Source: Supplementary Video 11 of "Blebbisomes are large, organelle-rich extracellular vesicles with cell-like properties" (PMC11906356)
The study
The authors study very large extracellular vesicles (EVs) released by cultured human and mouse cells, and ask how they form, what they contain and whether they also occur in animals.

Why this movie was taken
To look at material taken directly from an animal. Marrow was flushed from the femurs and tibias of 8-week-old female C57BL/6J mice, most cells were removed by low-speed centrifugation, and the supernatant went through the large-EV isolation (sieving and pelleting). The isolate was stained with MitoTracker Green FM (mitochondria) and SPY555-DNA (nuclei), and imaged 30 min after plating by DIC and widefield epifluorescence. The two frames checked are greyscale DIC, single panel, with no clock. Green arrow: a cell with a nucleus. Magenta arrowhead: an object the authors class as a large EV. Yellow arrowhead (not in the first or last frame): a red blood cell. Field 22 × 33 µm; 12.8 min in all, 27 frames, so roughly 30 s apart if evenly spaced.

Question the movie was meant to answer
How do the shape and surface of the magenta-marked object behave over time, compared with the nucleated cell beside it?

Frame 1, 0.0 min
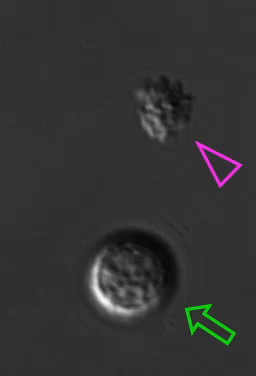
Mouse marrow holds developing blood cells, along with anucleate bodies that arise normally, such as red cells, reticulocytes and megakaryocyte fragments. This preparation was depleted of most cells and enriched for large EVs, so one nucleated cell and one presumed vesicle now lie side by side as a comparison. In a living cell, the actin cortex and its myosin motors hold the membrane under tension, and local actin assembly pushes it into ruffles or protrusions. The movie asks whether a body without a nucleus can still remodel its surface, which would need only cytoskeleton, membrane and ATP, perhaps from mitochondria it carries.

At the start, the nucleated cell is rounded, about 8 µm across, with a smooth, unbroken edge around a mottled interior and no protrusions, as expected of a marrow cell that has not spread. The presumed EV is smaller, about 5–6 µm, and its membrane is thrown into folds and knobs that give it a scalloped outline. Those folds could be active ruffles, or slack membrane around a shrunken body; one frame cannot separate them. DIC alone also cannot show that it lacks DNA or contains mitochondria, and a lobulated reticulocyte, a crenated red cell or an apoptotic fragment could look similar.

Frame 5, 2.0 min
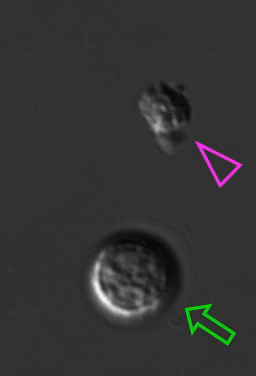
The presumed EV is remodelling its surface, which favours an active body over a fixed, shrunken one. At 1.0 min it has pushed out a rounded lobe about 2 µm across at the end nearest the nucleated cell, carrying that end about 1 µm outward. By 1.5 min more than half of this extension has drawn back, and at 2.0 min a broader lobe stands at the same place, while many of the original knobs have flattened and the main body is more compact. The view at 0.5 min repeats the first one, so it says nothing about whether the EV was still before the lobe appeared.

The lobe is smooth and lacks the body's granular texture, so it is probably a bleb, where internal pressure lifts membrane off the cortex and actomyosin later pulls it back. A thin, actin-driven sheet would also fit. Rolling could bring a lobe in and out of view, though its return at the same site argues against that, and an apoptotic fragment could also bleb.

The nucleated cell stays round, with only slight shifts in its contents and a faint unevenness along one edge.

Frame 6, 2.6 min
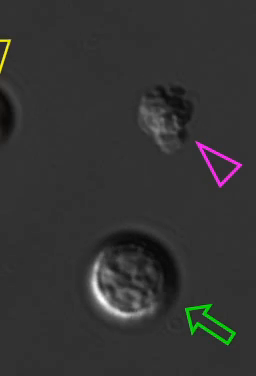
The presumed EV keeps its lobe extended but is re-folding its surface. The lobe, smooth at 2.0 min, is now crossed by fine creases with a small knob at its side, and its boundary with the body is less distinct. In blebs of other cells, actin and myosin rebuild a cortex under the bare membrane within about a minute and wrinkle it as they contract. That probably fits here, though the lobe has not clearly shortened, and small ruffles or a slight tilt could also crease it. Knobs stand out again at the opposite end, so the earlier flattening was a passing phase.

A red cell, marked by the authors, has entered at the edge of the field. Red cells cannot crawl, so fluid probably carries it. The EV and nucleated cell hold their places, suggesting that both rest on or adhere to the substrate. The red cell's visible rim is smooth, unlike the EV's, but a crenated red cell would differ too. The nucleated cell remains round.

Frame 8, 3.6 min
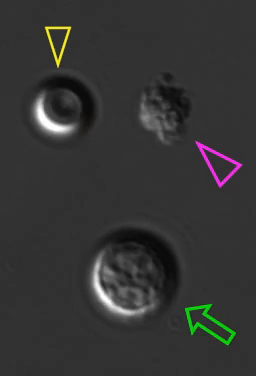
The presumed EV is drawing in its lobe while pushing out membrane at the opposite pole. The lobe's tip has pulled back by at least 0.5 µm and broken into narrow folds, and a knob about 1 µm across stands out at the far end. This supports the idea of a cortex rebuilt under the bleb and contracting, with displaced cytoplasm perhaps raising pressure where the cortex is weaker. The edge of the main body beneath the knob has hardly moved, so this is local retraction and local outgrowth more than sliding of the whole EV. The nucleated cell and a speck resting beside it moved about 0.2 µm the same way, a drift of the whole field that accounts for only part of the EV's change.

The red cell travelled about 7 µm across the field, across the EV's direction of outgrowth, so simple flow explains the EV's change poorly, though a local nudge is possible. Now in full view, the red cell is smooth-rimmed with an even interior and no granules, quite unlike the folded, granular EV, which makes an ordinary red cell an unlikely identity for it. The nucleated cell remains round.

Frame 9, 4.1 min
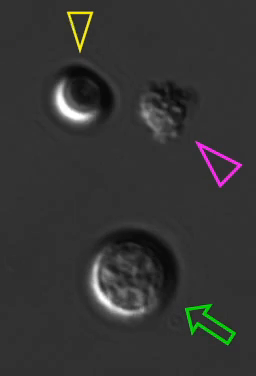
The presumed EV is shifting its protrusive activity around its surface: the far-end knob has been drawn back by about 0.7 µm since the previous view, and a thin, faint flap now projects a similar distance from the side next to it. The lobe's end has barely moved, so the body has shortened rather than slid. Local cortical contraction at one spot, with membrane pushed out at another, would fit. The flap's thinness suggests an actin-driven ruffle more than a pressure-filled bleb, but DIC cannot show actin, and a slight roll could also expose it.

The red cell drifted about 2 µm toward the EV, and its outline became slightly oval, probably as the disc tilted. It is not touching the EV, and the flap faces away from it, so direct contact cannot explain the remodelling. The nucleated cell remains round and in place.

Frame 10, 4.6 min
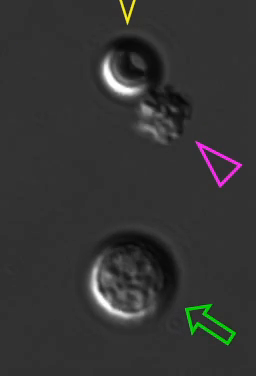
The presumed EV has pushed out membrane on a new side. The thin flap seen at 4.1 min is no longer distinct, and a shelf about 1 µm long now projects from the roughly opposite flank, beside the lobe end, with a cleft separating it from the rest of the body. Loss of one protrusion while another forms fits local cortical contraction and fresh membrane extension, and the shelf's low, flattened look suggests a ruffle, though its actin content is unknown.

This step is harder to interpret, because the red cell drifted about 4–5 µm and now touches or overlaps the EV's edge. A nudge could have rolled the EV and exposed a fold that already existed. The EV's centre moved by only a few tenths of a micrometre, and it was reshaping before they met, so contact cannot explain the activity as a whole. The red cell stays round and smooth-rimmed; its changed interior probably reflects tilt of its dimple. The nucleated cell remains round, with only slight internal shifts.

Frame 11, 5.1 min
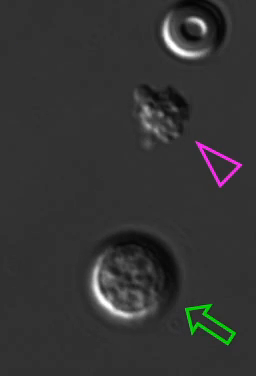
The presumed EV has drawn in or folded back the shelf of 4.6 min, and a faint, rounded knob about 1 µm across now projects beside the former shelf, next to the lobe end. The opposite flank and the lobe end have barely moved, so this is local reshaping more than rolling, and it makes a nudge from the red cell a weaker explanation for the shelf. The knob is smooth and blurred, as a small bleb lying out of the focal plane would be. A curled-up remnant of the shelf or a fragment being shed would also fit.

A lobe just over 1 µm wide, set off by a notch, stands where the red cell had overlapped the EV, so it may be new or merely uncovered. The red cell drifted about 6 µm away without dragging the EV along, which suggests that the EV adheres to the substrate. Its central dimple now shows face-on, as in a normal biconcave disc. The nucleated cell remains round.

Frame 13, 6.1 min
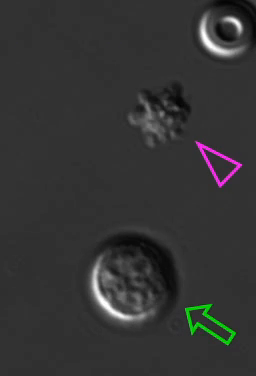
The presumed EV is now extending membrane at more than one point, giving it a star-like outline. A knob just under 1 µm wide projects about 0.4–0.7 µm from the flank beside the former shelf, and a second lobe at the far pole reaches about 0.7 µm farther out. Between them, the lobe on the corner that the red cell had overlapped has drawn in by about 0.4 µm. The outline gains about as much area as it loses, so shrinkage crumpling a slack membrane explains this poorly, and rolling alone would not readily extend two separate sites while the corner between them withdraws. Small actin-supported protrusions, with cortical contraction deepening the clefts, would fit, though small blebs cannot be excluded.

The blurred knob of 5.1 min is now sharper and continuous with the body, which weakens the idea that it was a fragment being shed; it probably moved into focus or was partly drawn in.

The red cell drifted about 3 µm farther away, so these changes need no contact with it. The nucleated cell stays round, with only slight internal rearrangement.

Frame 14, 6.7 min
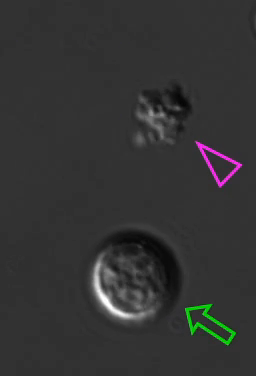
The presumed EV is pulling in part of its star-like outline while putting out membrane beside it. The knob on the flank near the former shelf has withdrawn by about 0.5 µm, but the opposite edge has barely moved, so this is local retraction more than a shift of the whole body. Fine knobs across the body have given way to broader, longer ridges, as a contracting cortex gathering membrane into folds would produce, though a small tilt or focus change could contribute.

A smooth, blurred knob about 1 µm across now stands off the corner near the lobe end, close to where a similar one appeared at 5.1 min. It is probably a bleb lying out of focus, either newly formed or the neighbouring knob swung outward. No connection to the body is visible, so shedding, which I played down at 6.1 min, is possible again.

The red cell has almost left the field, so contact with it explains none of this. The nucleated cell stays round, with slight internal rearrangement.

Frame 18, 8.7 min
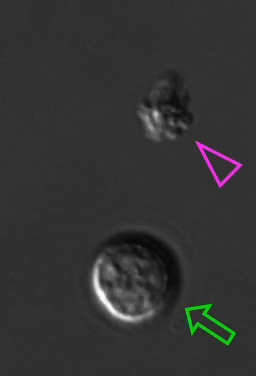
The presumed EV has shifted its main outgrowth to the pole facing away from the nucleated cell. One flank first drew out to a point at 7.2 min, as a faint dome began at that far pole, then retracted by 7.7 min, leaving the body narrower. By 8.7 min the smooth dome is a lobe about 2 µm across that extends the far pole by roughly 1 µm, while the opposite end has drawn in by 0.5–0.7 µm and the rest of the body is gathered into coarse folds. Cortical contraction squeezing cytoplasm toward a weaker spot would produce such a bleb, as I proposed for the first lobe at the opposite pole. A broad ruffle or partial roll could also contribute.

The blurred knob near the former lobe end met the body by 7.2 min and is no longer separate, so retraction or folding back fits better than the shedding I reopened at 6.7 min.

The red cell has left, so the reshaping continues without contact. The nucleated cell rearranges its contents more than before, or turns slightly, but remains round and in place, extending no comparable protrusion.

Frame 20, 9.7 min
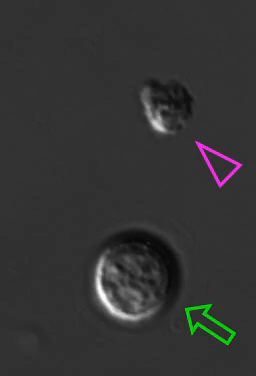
The presumed EV is now pulling itself into a more compact, rounder body. The tip of the far-pole dome drew back by roughly 0.6 µm at 9.2 min and about 0.3 µm more by 9.7 min, while the end facing the nucleated cell drew in by about 0.3–0.4 µm in all, so the body shortened from about 6 to 5 µm. Both ends moved inward, which points to contraction rather than sliding. The EV did not only retract: in the last step the far-pole corner beside the shrinking dome swelled by nearly 1 µm, which leaves a notch between the two. A smooth edge has replaced the coarse folds along the flank below that corner and around the nearer end.

An actomyosin cortex rebuilt beneath the dome and tightening more widely would fit, extending the bleb-retraction idea of 8.7 min, and the new bulge may hold cytoplasm displaced by it. Simple shrinkage should crumple the membrane, but here the outline smoothed as it shortened, so some volume may also have shifted into height. A roll toward an end-on view could also shorten and smooth it, and DIC cannot exclude that. The earlier flattening at 2.0 min was transient, so this compact state need not be an endpoint.

The nucleated cell stays round, with modest internal rearrangement and no protrusion.

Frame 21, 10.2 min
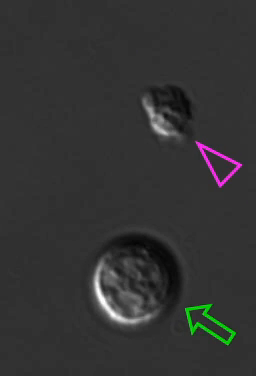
The presumed EV has not settled into the compact, smooth form of 9.7 min; by the next view it is folding again. The lobe at its far-pole corner has drawn in by about 0.4 µm and the notch there has closed into a blunt edge. The flank that had just smoothed now has an indentation, separating a rounded lobe at the end facing the nucleated cell from the rest of the body. Local cortical contraction at this waist, with cytoplasm pushed into the nearer lobe, would fit. A faint fringe, up to about 0.9 µm deep, has appeared beyond one side of that lobe and could be a thin new ruffle or out-of-focus membrane.

The nucleated cell moved about 0.3 µm in the same direction, together with a speck resting beside it, so about half of the EV's apparent displacement toward the cell is shared drift. The EV's overall length is unchanged, so this step is a local rearrangement and not a further shortening. Drift cannot produce the indentation, although a slight roll could expose an existing fold. The nucleated cell remains round, with only subtle internal change.

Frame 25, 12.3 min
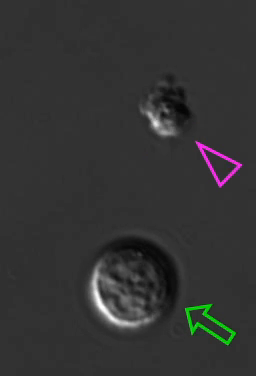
The presumed EV is protruding strongly again, so the compact form of 9.7 min was indeed no endpoint. At 11.3 min its surface had changed only modestly, mainly by partial loss of the faint fringe; the 10.8 min view repeats the previous one, so this is one quiet step and not a long rest. By 11.8 min its far pole had put out narrow knobs separated by clefts, the longest reaching about 1.3 µm beyond the earlier blunt edge. By 12.3 min that knob had swung sideways and drawn back only slightly, by about 0.2 µm, and its neighbour had partly merged with the body. The indented flank now bears small points, and the fringe at the nearer end has gone.

Pressure released through weak spots in a contracted cortex would explain such outgrowth, but the knobs' narrowness fits actin-driven ruffles equally well. The bright rim of the indented flank and much of the body's surface pattern persist while the knobs form, so rolling of the whole EV explains them poorly.

The nucleated cell drifted about 0.4 µm away from the EV between 11.3 and 12.3 min, opposite to the new outgrowth and mostly with the field as a whole, so shared drift cannot explain it. Its contents rearrange, which suggests internal movement or slight rotation, yet its edge stays smooth and round.

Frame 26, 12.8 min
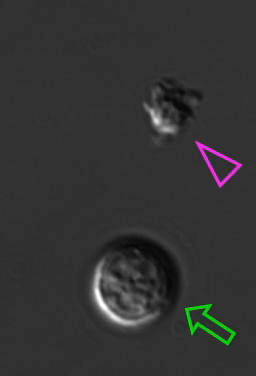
The presumed EV is still redirecting its outgrowth as the movie ends. The far-pole knobs have merged into a blunter, folded edge, while a narrow arm now reaches about 1 µm from the flank opposite the indented one. A faint knob also appears beyond the end facing the nucleated cell, its link to the body unclear, so it could be an out-of-focus bleb or a shed fragment. The arm's slender shape probably reflects local actin assembly, though a fold swung outward by a roll would look similar.

The nucleated cell shifted about 0.2 µm toward the arm's side, too little to account for it. It stays round, with internal rearrangement and slight unevenness at one edge.

Across nearly 13 minutes, repeated extension and retraction around its surface favour an active cortex and continuing energy supply in the EV. DIC shows neither its actin nor mitochondria, and a blebbing apoptotic fragment remains possible.

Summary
A membrane body can reshape itself without a nucleus if it keeps a working cortex, membrane reserve and ATP. The presumed EV, about 5–6 µm across and folded from the start, did so for nearly 13 minutes. It extended a smooth lobe toward the nucleated cell by 1.0–2.0 min, then creased it and partly drew it back by 3.6 min. Outgrowth moved around its surface (3.6–5.1 min), giving a star-like outline at 6.1 min and a dome at the far pole at 8.7 min. By 9.7 min it had shortened into a compact, partly smooth form. It threw out narrow knobs again at 11.8 min, and a slender arm at 12.8 min.

Blebbing and actin-driven ruffling, with cortical contraction between them, probably both contribute, but neither actin nor myosin was imaged. The nucleated cell kept a steady diameter of about 7.5 µm and a nearly smooth edge, with only its contents rearranging. A red cell drifted past between about 2.6 and 7 min, kept its smooth rim and cannot account for the activity.

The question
The movie answers the behavioural comparison clearly for this one pair. The marked object changed shape and surface repeatedly and reversibly, while the nucleated cell beside it kept a round outline. The frames at 0.0, 6.1, 9.7 and 12.8 min show this best: folded, star-like, compact, then protruding again. Field drift, shared by the cell and a speck beside it, is about 0.3 µm or less in most steps and does not produce these changes. Rolling may explain some single steps, but hardly the outgrowth at two sites with withdrawal between them at 6.1 min, or the inward movement of both ends by 9.7 min.

It answers only partly whether this is how large EVs from marrow behave. One object was followed, and the DIC frames show neither absence of DNA nor presence of mitochondria. They also cannot exclude an apoptotic fragment.

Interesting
First, the EV reshapes in nearly every distinct view, much as fast as a large EV from cultured cells in a companion movie: outlines about 40 s apart overlap by roughly 80% in both. Several views here repeat the one before, so the apparent pauses at 0.5 and 10.8 min are not rests. In other cells a bleb grows in 10–30 s and retracts over 1–2 min (PMC4632591), so some cycles were probably missed. From 9.7 min its projected area is also about 10% smaller, perhaps through contraction or a change in height. Confidence in the steady activity is high, in the late change low. Faster 3D imaging with actin and membrane labels, with blebbistatin or an Arp2/3 inhibitor, would test both.

Second, the EV protrudes on all sides yet, once drift is removed, its centre ends within about 0.5 µm of its start, so it remodels without crawling. It may be weakly adherent or lack stable polarity. I am fairly sure of the small displacement, not of the cause. Interference reflection imaging, adhesive coatings and chemokine gradients would help.

Third, its lobulation also resembles young marrow reticulocytes, which are multilobular and motile, lack a nucleus and keep residual mitochondria (PMC8959883), so the two dyes alone might not separate them. Megakaryocyte fragments are another possibility. This is a guess; Ter119, CD71, CD41 and annexin V staining would test it.

